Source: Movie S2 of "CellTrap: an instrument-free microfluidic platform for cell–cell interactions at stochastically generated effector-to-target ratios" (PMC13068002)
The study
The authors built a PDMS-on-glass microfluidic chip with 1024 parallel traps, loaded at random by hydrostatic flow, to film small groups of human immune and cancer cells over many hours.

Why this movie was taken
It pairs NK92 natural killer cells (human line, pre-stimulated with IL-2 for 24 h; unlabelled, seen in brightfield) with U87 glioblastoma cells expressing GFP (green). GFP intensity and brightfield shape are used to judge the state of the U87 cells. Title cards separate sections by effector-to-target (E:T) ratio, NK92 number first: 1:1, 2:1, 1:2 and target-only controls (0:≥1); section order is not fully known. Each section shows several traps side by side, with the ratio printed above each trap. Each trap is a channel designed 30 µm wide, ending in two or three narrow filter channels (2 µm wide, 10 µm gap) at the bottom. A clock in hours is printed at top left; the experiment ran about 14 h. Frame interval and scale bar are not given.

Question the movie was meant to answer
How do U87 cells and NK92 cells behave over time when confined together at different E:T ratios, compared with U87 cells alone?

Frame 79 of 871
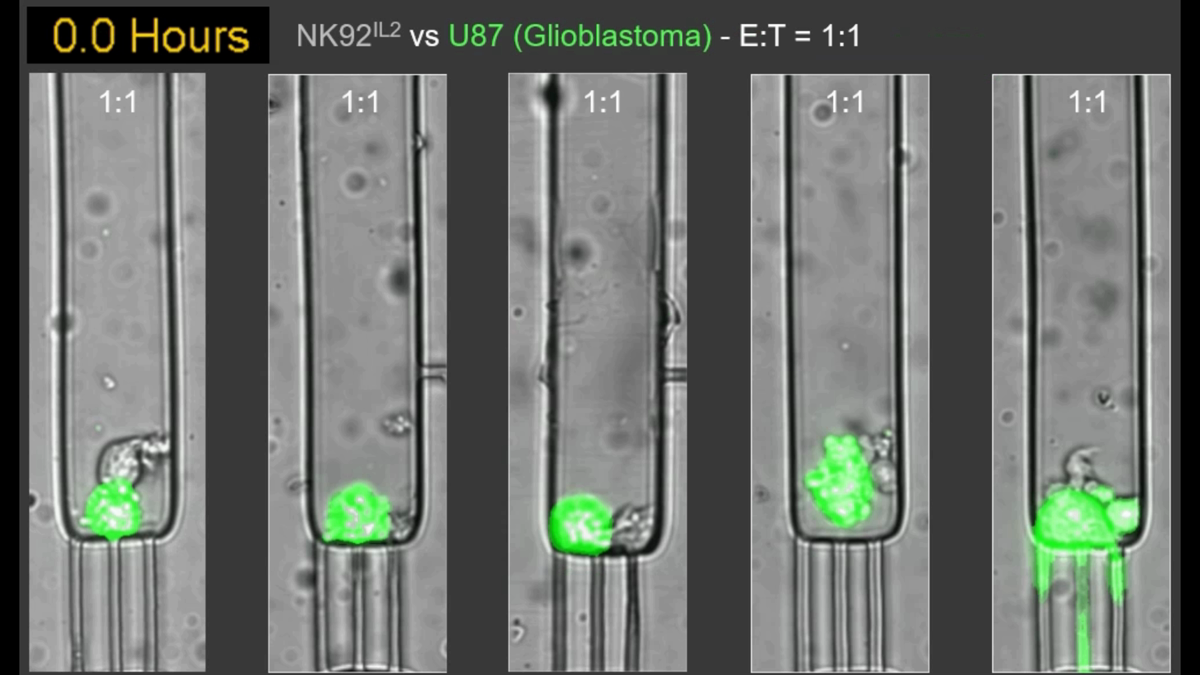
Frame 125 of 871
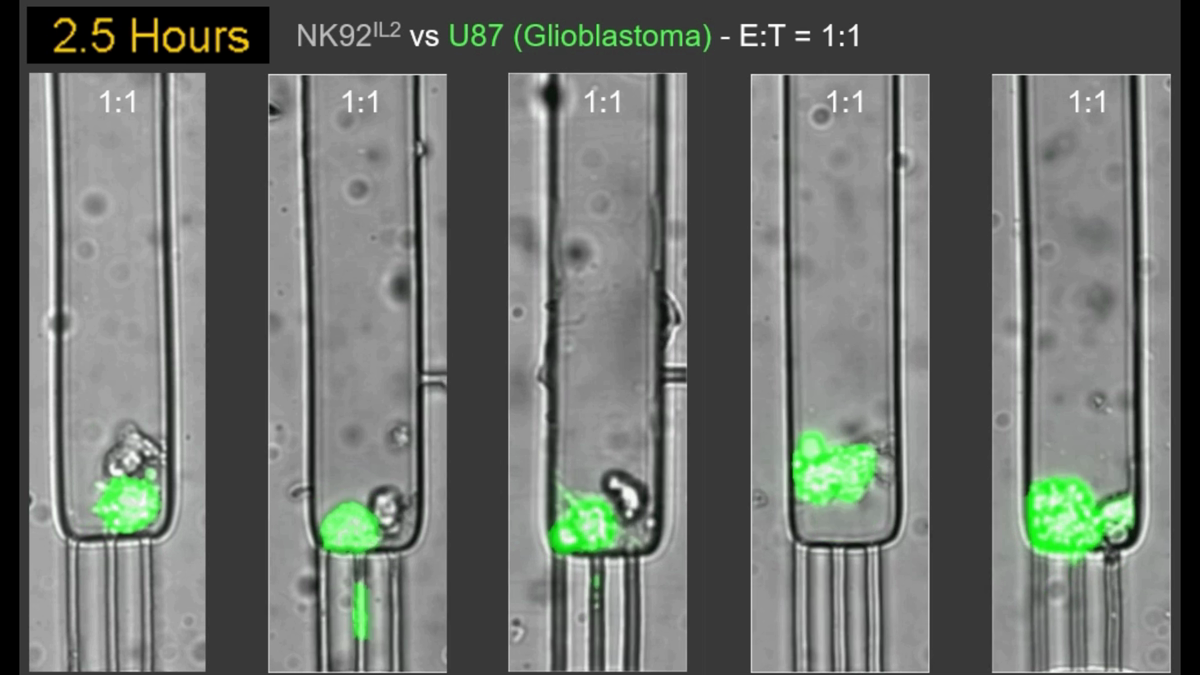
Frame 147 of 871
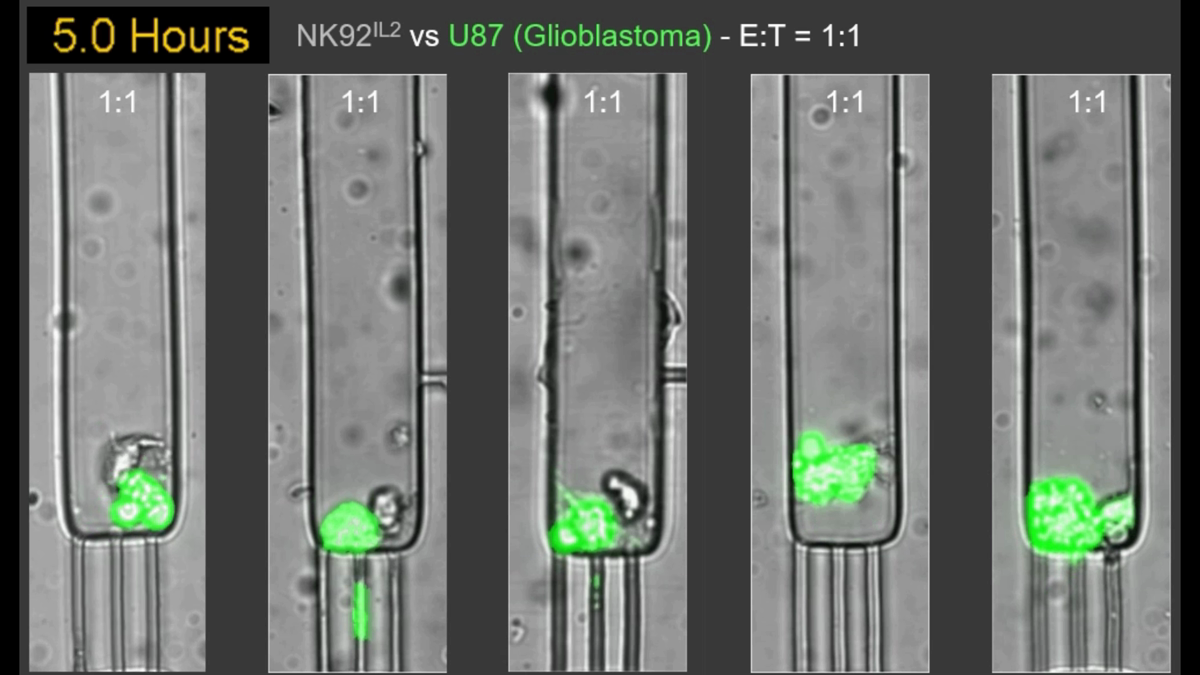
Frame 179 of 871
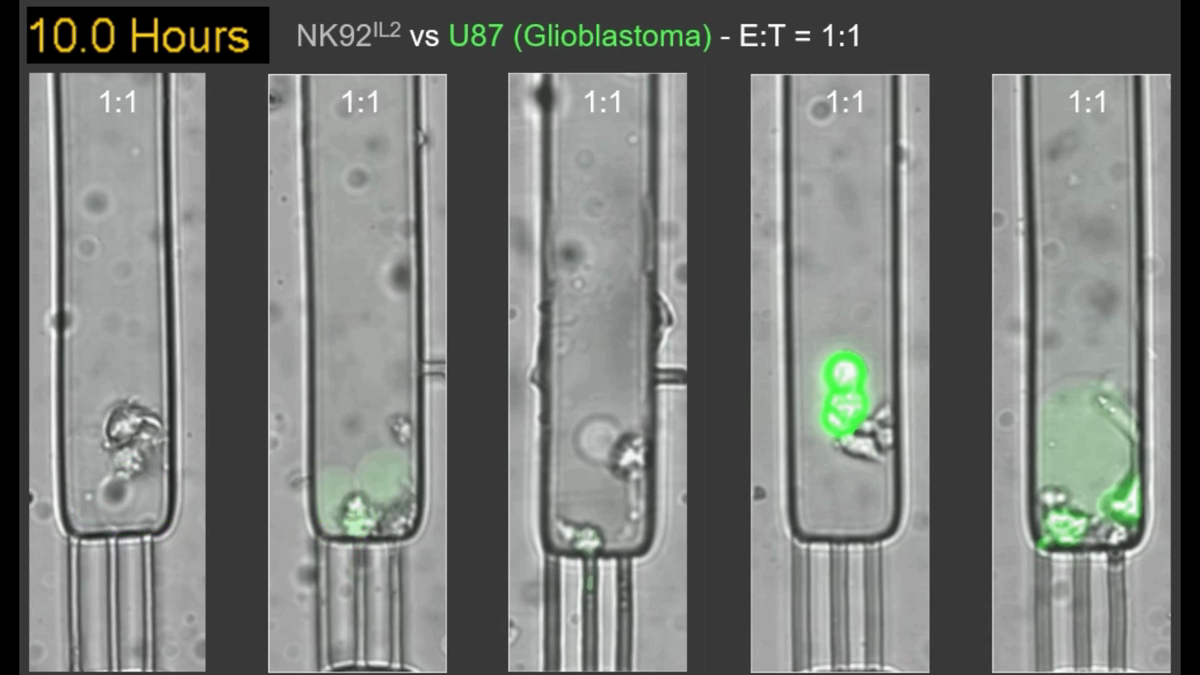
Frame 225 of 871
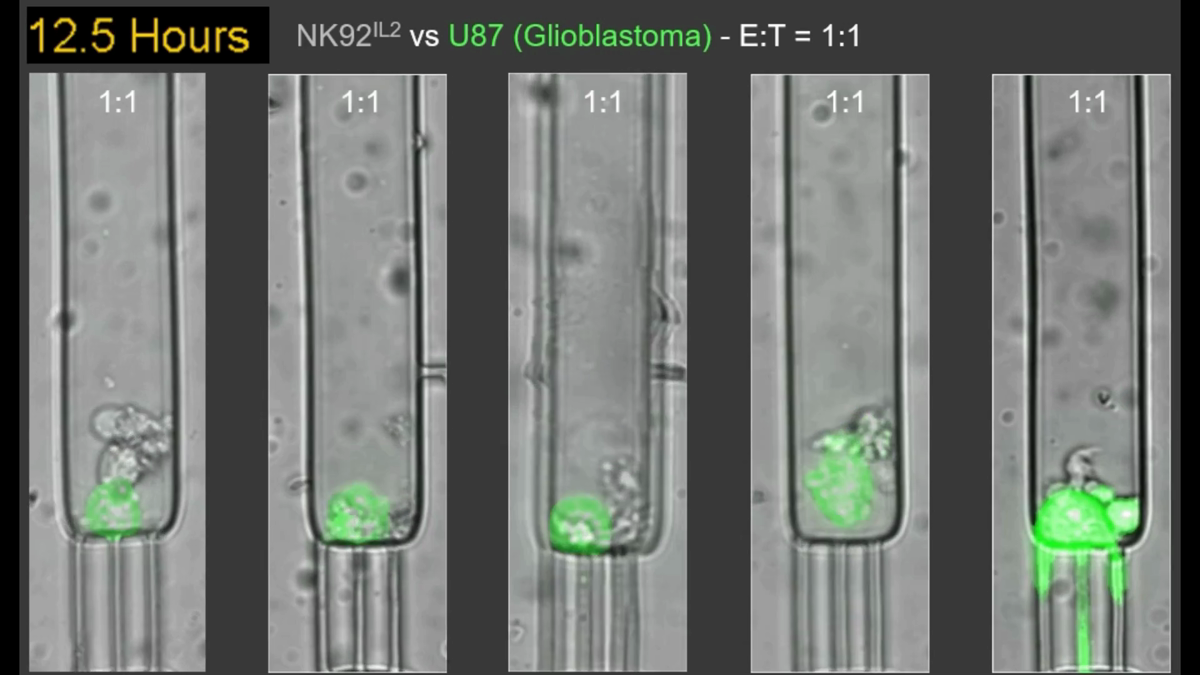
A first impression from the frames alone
A U87 target dies hours after its killer appears to have broken up. Seen: an NK92 cell sits on the target at 0.0 h. At 2.5 h only small granules lie there, and later only a granular body beside the smaller lobe. The target keeps strong GFP and reshapes through 7.5 h, then has become a faint balloon by 10 h. Inference: if the killer was lost early, the lethal hit was delivered within the first hours and a slow programme inside U87 set the delay. That would also help explain why extra killers gave no visible acceleration. The granular body could instead be the same NK92 cell, moved and still attacking.

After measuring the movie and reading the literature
Did a target outlive its killer? Unproven here
In one trap a brain-cancer cell burst between 7.5 and 10 hours after a natural killer cell on it had turned into a cloud of granules, but an unlabelled body of unknown condition was still beside it before it burst, so the pictures cannot show that the killer was lost early or that a slow death programme was running.

The tests that would decide this finding cannot be run: no viability dye, no granzyme, caspase or calcium signal in U87, no early removal of the killer, and only one still every 2.5 h. The one test available, whether death came unusually late, went against it.

What is seen, in 1 of 5 traps labelled 1:1: at 0 h an unlabelled hooked cell lies on a large U87 cell. At 2.5 h a cluster of grains covers about the same area (116 against 104 um2). By 5 h the top is clear. Green area holds to 7.5 h (545 um2) and by 10 h the cell is a faint ghost. The 12.5 h panel repeats 0 h.

Loss of the killer is not shown. An unlabelled body lies in the lower right corner, visible by eye at 5 h and by measurement at 7.5 and 10 h (55 and 49 um2 non-green area). I favour the same NK cell moved and still in contact, at about even odds. A dying remnant is a serious rival: close up, the 7.5 h body is a clear dome over condensed grains, a bead-like cluster appears in a 1:2 trap, and the authors say NK92 cells appear to become exhausted and die. Even so, early loss of the cell would not prove an early lethal hit.

The cell count is also doubtful. The green lobe is a separate bright body at 10 h, when the big cell has lysed, although it is joined to it in the thresholded image before that.

Timing is ordinary here. In 3 of the other 4 1:1 traps green is lost in the same 7.5-10 h window, with an NK cell visible at 7.5 h. For the first reader: in these panels extra killers do not speed death, with loss by 10 h in 2 of 5 2:1 traps. But the panels are chosen, and the paper reports faster killing at 2:1.

In the PBMC movie 3 of 5 1:1 traps show an unlabelled cell up to rupture. Literature: slow Fas-ligand kills after brief contacts are known for primary NK cells; NK-92MI first lysis at 390-500 min is known; T-cell hits on tumour cells decay within about an hour. What is left as new is only the order of the two deaths, and this movie does not establish it.

Verdict: a real change in appearance, in one trap, with cause, killer fate and cell number untested.

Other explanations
1. The NK cell was dying at about 2.5 h and the corner body is its remnant (about 35%). For: separate grains at 2.5 h; dome and condensed grains at 7.5 h; similar cluster in 1:2 trap 1; the authors say NK92 cells 'appear to become exhausted and die'. Against: still a compact body 5 h later; NK92 alone are about 90% viable at 14 h in same-chip controls (Fig. S4C), though that excludes target contact. A slow programme would still not follow: Fas ligand or effector contents on debris, or a hit just before the NK cell failed, fit too.

2. The first reader's version, a subset of rival 1 (about 7%): killer lost by 2.5 h, hit already delivered, slow U87 programme. For: target green to 7.5 h. Also for: extra killers do not speed death in the panels shown - green is gone or nearly gone by 10 h in 2 of 5 2:1 traps and 3 of 5 1:1 traps. Against: these are chosen panels; over whole cohorts the paper reports 2:1 killing somewhat more (26.7 against 21.5%) and states it is earlier; equal timing has many causes; tests a-d are missing.

3. Cell count or identity wrong (about 15%): the corner body is another NK cell or debris of the second green cell. For: the lobe is distinct at 10 h; a pale layer lies under the lobe at 2.5 h, which could hide a flattened cell. Against: no clear second unlabelled cell at 0 h.

4. U87 death from loading stress (under 5%). For: strands in three filter channels at 0 h. Against: they retract by 2.5 h; target-only death about 4.4%.

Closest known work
Nearest, opened: PMC5216932. NK92-MI and primary NK on U-2 OS. Same: NK-92 family on adherent tumour cells; slow killing by Fas ligand after brief contacts and fast granzyme killing after one sustained contact are both described. Differs: the slow mode was shown for primary NK; NK92-MI holds contacts often over 1 h and 71% of its kills show granzyme B activity; killer death is not the subject.

PMC8410835 (opened): CTL on solid-tumour cells; lag from first binding to death 1.8 +/- 1.5 h; damage half-life about 57 min. Same: death separated from contact. Differs: T cells; decaying hits make one early hit acting after 5-7 h less likely.

PMC5562680 (opened): NK-92MI and MCF7 microwells, first target lysis about 390-500 min, so this timing is ordinary. Order of killer and target death not in the passages read.

PMC4820656 (opened): single-NK killing in microwells; NK death not in the passages read.

PMC13670589 (opened): multi-hit delay, T cells.

PMC7386628 and PMC5339542: listings only.

Left as new: only the particular order 'NK92 breaks up, then U87 lyses hours later', which I did not find in print (titles and abstracts only) and which this movie does not establish.

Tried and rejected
- Intermediate time points: the file holds one still per 2.5 h.
- The 12.5 h panel of this trap: it is the 0 h image again (green area 545 against 546 um2).
- Automatic texture mask: finds visible NK cells in traps 1-3 but misses bodies next to green signal or wall; its fall in this trap at 5-7.5 h (to 56 and 94 um2) is reported but not taken as loss.
- Fixed corner box: confirms the corner body at 7.5 and 10 h, not at 5 h (11 um2).
- Hand boxes for lobe brightness: the 5 h box returned no pixels and clipping biases the rest.
- Separating the lobe from the big cell by threshold: joined at 0-7.5 h, separate only at 10 h.
- My earlier description of the 7.5 h body as smooth and intact: withdrawn after the close-up, where a dying cell is also plausible.

